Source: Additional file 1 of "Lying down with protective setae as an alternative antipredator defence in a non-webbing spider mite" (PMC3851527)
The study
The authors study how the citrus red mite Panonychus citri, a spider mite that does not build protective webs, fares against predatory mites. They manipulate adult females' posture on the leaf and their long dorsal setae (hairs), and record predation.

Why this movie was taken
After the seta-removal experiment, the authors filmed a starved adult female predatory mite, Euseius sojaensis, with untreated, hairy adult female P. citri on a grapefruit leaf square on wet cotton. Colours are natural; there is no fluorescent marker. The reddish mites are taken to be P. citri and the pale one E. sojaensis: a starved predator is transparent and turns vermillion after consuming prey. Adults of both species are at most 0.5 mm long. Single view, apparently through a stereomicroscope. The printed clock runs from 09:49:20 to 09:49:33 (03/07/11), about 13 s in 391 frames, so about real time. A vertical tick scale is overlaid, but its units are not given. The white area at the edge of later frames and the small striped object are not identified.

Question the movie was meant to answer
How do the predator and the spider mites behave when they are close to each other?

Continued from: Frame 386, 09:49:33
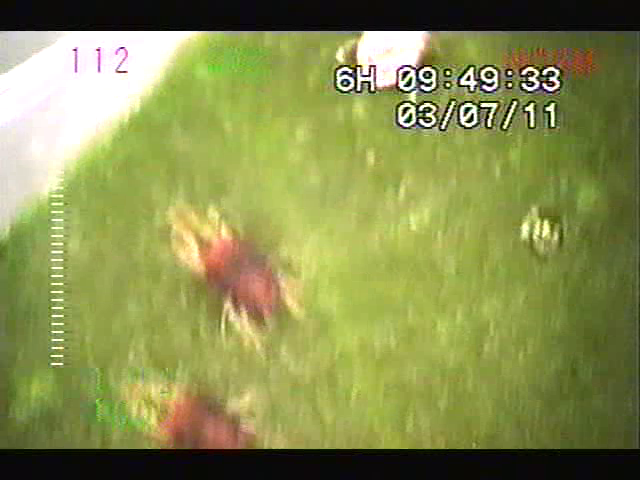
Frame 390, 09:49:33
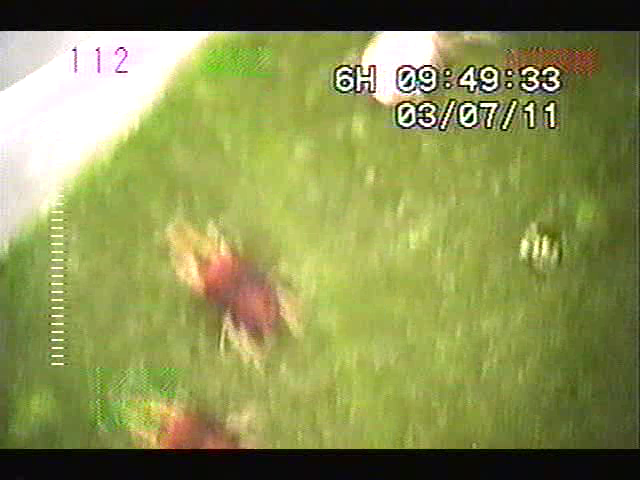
The predator shifts her hind legs but makes no clear further ground on the second female, so her walk away has slowed or become a pivot in place. Her pale rear is carried along with the leaf, moving almost exactly as far as the prey does. The hind leg on the side the prey's head faces has drawn in or been hidden by her body, while a leg on the other side now stretches outward. That exchange fits a step or a small turn, but her front is out of view and a brief hold in the recording hides the order of movements.

Both P. citri females keep their spacing and orientation, and the second still holds her front legs ahead and hind legs splayed back. The movie ends with repeated probing, retreat and no visible feeding or flight. This is consistent with passive deterrence, but it cannot separate the setae from the spread legs, or exclude a later return by the predator.

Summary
A touch- and odour-guided hunter meets two web-less spider mites whose defence, if they have one here, must come from their own bodies. At 09:49:20 the pale, presumably starved *Euseius sojaensis* stands more than a body length from the nearer *Panonychus citri* female. She pivots and walks in, her forelegs spread as feelers. From :22 to :25 she probes that female's hind legs, down to their bases beside the flank, with a brief reach to the second. She eases back, edges in again among the hind-leg tips, and at :27 recoils in little more than a tenth of a second. At :28 she switches to the second female, circles to her outer flank (:29–:30), lays a foreleg over her rear margin, and at about :31 brings her front among the hind-leg tips, about a fifth of a body length from the prey's body. She holds there for about half a second, then backs off and turns within another half second. By :32 she is walking away. Leaf movement dominates the final second, but she mostly gains ground on the prey until her progress stalls at the end. Throughout, both prey keep their legs splayed and neither visibly walks, kicks or is eaten.

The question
The movie answers this partly. The predator approaches, probes both females repeatedly with her forelegs, and leaves without a visible bite; the spider mites stay still with legs extended, neither fleeing nor visibly fighting. The interval :22–:27 shows probing of the first female and the first recoil, :28–:31 probing of the second and the second withdrawal, and :31–:32 the departure. Deterrence by passive contact is the likeliest reading, but the movie does not establish why she left. One long curved hair, probably a seta, is visible on the second female's flank, and a foreleg lies along it at the closest approach without visibly bending its base. The other setae are poorly resolved, the splayed legs could do the same job, and there is no hairless comparison here. The authors' companion side-view movie makes the seta reading more plausible: a predator stands on the long, curved, springy dorsal setae of a motionless female, well clear of her cuticle, and is suddenly gone, which its caption attributes to an elastic seta. The present movie is one predator over 13 seconds, with her front out of view at the end.

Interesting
First, the predator alternates between two prey, twice spanning both with her forelegs (:23 and about :28). She may compare cues before committing, or each contact may repel her toward the other. Confidence is high for the switching, low for the cause. Offering one or two prey, or unequal odours, would test it.

Second, both of her close approaches end in a quick reversal, at :27 from the first female and just after :31 from the second. This suggests a touch reflex, though a chemical cue or failed bite is possible. Confidence is moderate. High-speed side views, with setae trimmed or legs removed separately, would locate the trigger.

Third, both females face nearly the same way and receive almost all probing at the rear and hind legs. Shared orientation may be chance, or a response to light or the leaf; rear probing may simply follow from the predator's starting side. Confidence is low that either is adaptive. Mapping many females' headings with light and leaf rotated, and releasing predators from set directions, would tell.

